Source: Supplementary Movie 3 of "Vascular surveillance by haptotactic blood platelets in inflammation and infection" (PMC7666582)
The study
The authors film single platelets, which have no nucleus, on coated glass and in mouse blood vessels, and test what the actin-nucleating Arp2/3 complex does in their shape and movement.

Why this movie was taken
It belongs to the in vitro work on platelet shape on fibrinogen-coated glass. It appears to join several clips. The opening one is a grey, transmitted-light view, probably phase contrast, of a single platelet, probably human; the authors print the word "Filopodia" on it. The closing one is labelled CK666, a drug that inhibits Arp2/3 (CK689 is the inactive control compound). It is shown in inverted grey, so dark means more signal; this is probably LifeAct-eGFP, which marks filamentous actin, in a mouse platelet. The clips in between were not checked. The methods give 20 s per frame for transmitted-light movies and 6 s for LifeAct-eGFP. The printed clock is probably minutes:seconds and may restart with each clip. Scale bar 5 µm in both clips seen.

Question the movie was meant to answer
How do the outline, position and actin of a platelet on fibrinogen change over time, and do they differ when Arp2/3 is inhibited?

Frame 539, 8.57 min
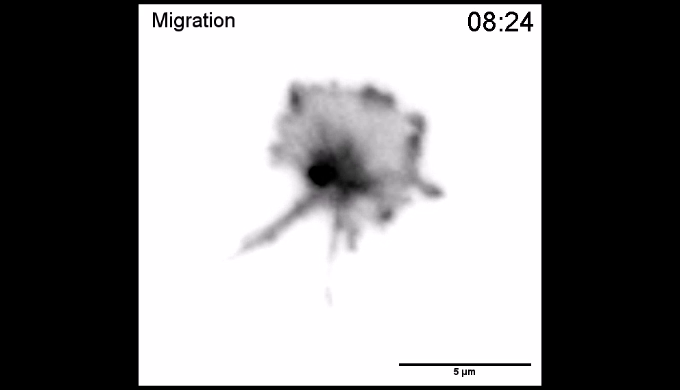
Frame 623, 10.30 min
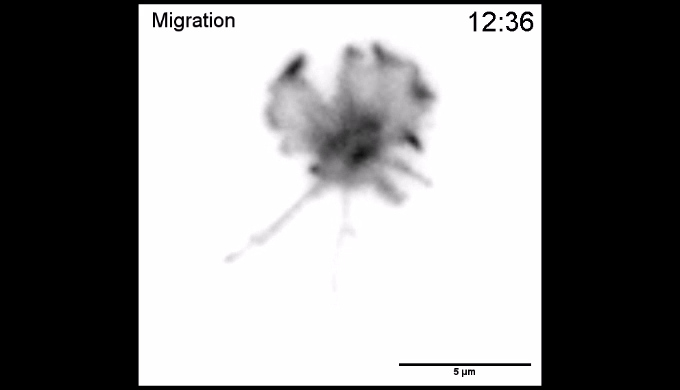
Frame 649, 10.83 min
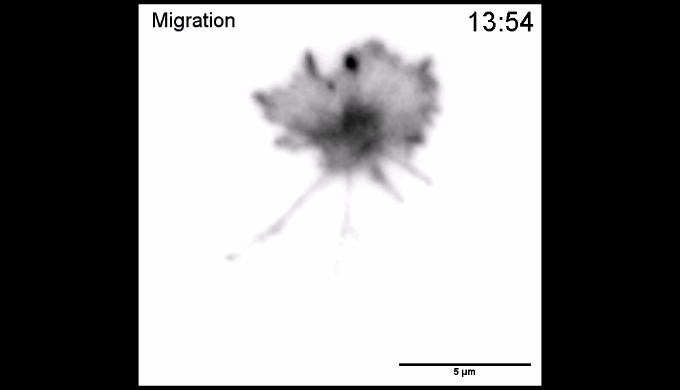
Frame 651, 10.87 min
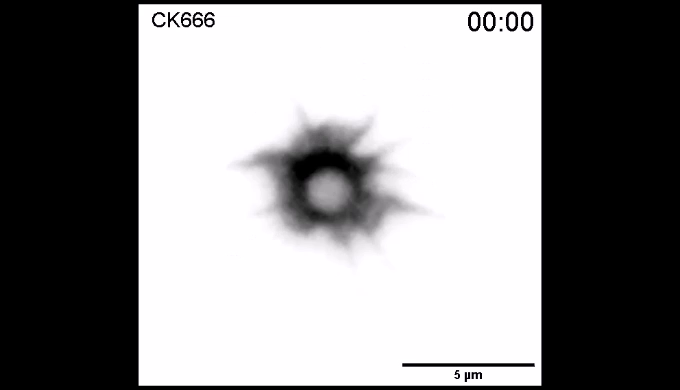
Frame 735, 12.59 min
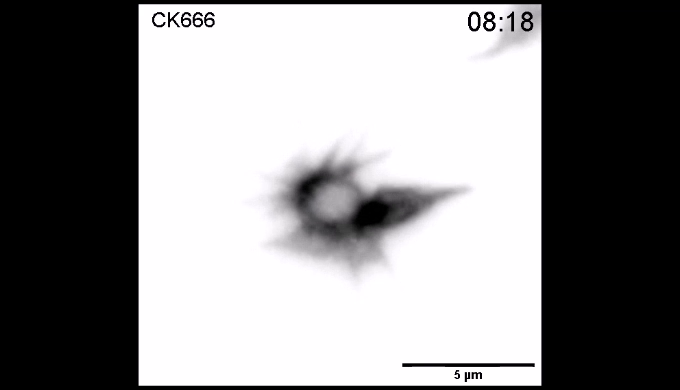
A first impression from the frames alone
A pair of glass-fixed actin spots flanks the rear, and their loss coincides with the body moving forward. Seen: the core-side spot stays within roughly 0.1 to 0.2 µm from 09:24 to 12:36 while shrinking, and the flank spot is just as fixed from 10:24 to 12:36. They lie on either side of the rear, about 3.5 µm apart by eye. The diffuse core moves forward between them. The earlier notes date their loss to about 12:54 and 13:42, the interval in which the rear margin catches up. Inference: they may be paired rear-flank anchors that hold the body and whose release permits the step, comparable to the pinned rear corners of the transmitted-light platelet. The notes described fixed spots but did not link the pair to the timing of the body's advance. They last much longer than the roughly 20 s the notes quote for nodules on fibrinogen. Folds left by the membrane remain possible, and this is one event in one cell.

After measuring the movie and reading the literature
Two glass-fixed actin spots in a crawling platelet
In one crawling mouse platelet, two dense actin spots stayed put on the glass for minutes while the cell moved past, but the rear of the cell also moved and sped up while both spots were intact, so there is no good evidence that they must let go first.

This is one crawling platelet with two spots and one loss episode. Two tests that the release idea needs came out against it, and two (markers for adhesion, membrane and force; other cells) cannot be run here.

The spots are real. Both hold their place: the core-side spot to 0.08 µm SD in x and 0.03 in y from 9:24 to 12:36, the flank spot to 0.04 and 0.03 µm from 10:12, 3.85 µm apart. A retraction fibre stays still as a reference and total signal is flat. Of 712 automatically tracked spots, 8 last two minutes or more, and only the flank spot moves less than 0.2 µm over its life.

They are not a matched pair. The core-side spot comes out of the core, travels 1.1 µm over its life and becomes fixed only late; a lamellipodial spot moves 1.6 µm towards it and seems to merge. The flank spot appears at about 9:30-9:48, is smaller and elongated, and is gone by 12:54. The core-side spot fades in steps from about 11:42 to the end.

The timing does not require release. The core moves at 0.29 and 0.31 µm/min with both spots visible and does not accelerate afterwards (0.19±0.08). The rear gains 0.54-0.65 µm before 12:36 and about 0.5 µm after.

Some measurements go against this reading. Four of five thresholds place a rear speed-up near 12:30, all 13 rear columns are faster after 12:18, and the columns nearest the flank spot were stalled and then moved. But all 13 columns also speed up at 10:12-10:30, by as much or more, while the core-side spot is near saturation and the flank spot is brightening. So one of two such speed-ups coincides with loss. A weak local drag from the flank spot remains possible; joint release as a necessary step does not.

What is seen is position, brightness and edge movement. What the spots are, what force they bear and why they fade are untested; a membrane fold is possible. The CK666 clip also has long-lived bright points in a cell that does not crawl, so persistence alone says little about crawling.

The source paper describes leading-edge waves for this clip and shows fixed or averaged actin in Figs 2, 3 and 6; Supplementary Fig. 3 was not available. The nearest known result is the platelet actin nodule, with talin and vinculin and a median life of 22 s (PMC4458878). What is left as new is one spot lasting over three minutes in one crawling cell.

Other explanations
1. Paired anchors whose joint release permits the step: its own refuter is met (about 0.6 µm of rear advance with both intact), an equal speed-up happens with both intact, and the core does not accelerate after loss (0.19±0.08). About 5%. 
2. Weak local drag from B alone: supported by the 12:30 break and the stalled columns near x 378-384; 1 of 2 speed-ups, one cell. About 12%. 
3. Membrane fold, ruffle or collapsed lamellipodium: B arises on a receding flank, A seems to take in a lamellipodial spot. No membrane or z data. About 15-20%. 
4. Bleaching, focus or drift: total signal is flat at 19.8-20.8, the left fibre is stable, A and B fade at different times. Under 3%. The lower fibre shifts by a few px and is faint, so it was not used as the reference. Clipping hides A's early decay.

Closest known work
Nearest: PMC4458878 (opened): LifeAct-GFP mouse platelets on fibrinogen form WASp/Arp2/3-dependent actin nodules, 0.50 µm wide, enriched in talin and vinculin, median lifetime 22.1 s (quartiles 13.5-36.3 s). Same: probe, substrate, approximate size of B. Differs: early spreading, not crawling. Left as new: one spot fixed for over 3 min (B) in one crawling cell. 
PMC10465724 (opened): a few force hotspots at ends of actin bundles, anchored in vinculin adhesions. Differs: non-crawling human platelets on gels. 
PMC5882949 (opened): 65% bipolar vinculin adhesion pattern on fibrinogen. Differs: fixed cells. 
PMC3086868 (opened, a check, only references returned; abstract): adhesion strength sets keratocyte shape and edge behaviour. 
PMC7666582 (source, opened): no such spots in the passages searched.

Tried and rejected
Body masks in checks failed because the side bars were included (panel is x 139-540); redone in a check. Rear traces from a check replaced by sub-pixel edges at five thresholds; levels 80-100 fail near x 372-390. Phase registration on the tails was unstable; fibre cross-sections used instead. The sliding window 9:12-10:24 (-0.07) reflects a transient rear protrusion or column switch, and rear slowing before 10:00 inflates part of the 10:12 speed-up in a check. The paired-release reading was tested by the split analysis and rejected.

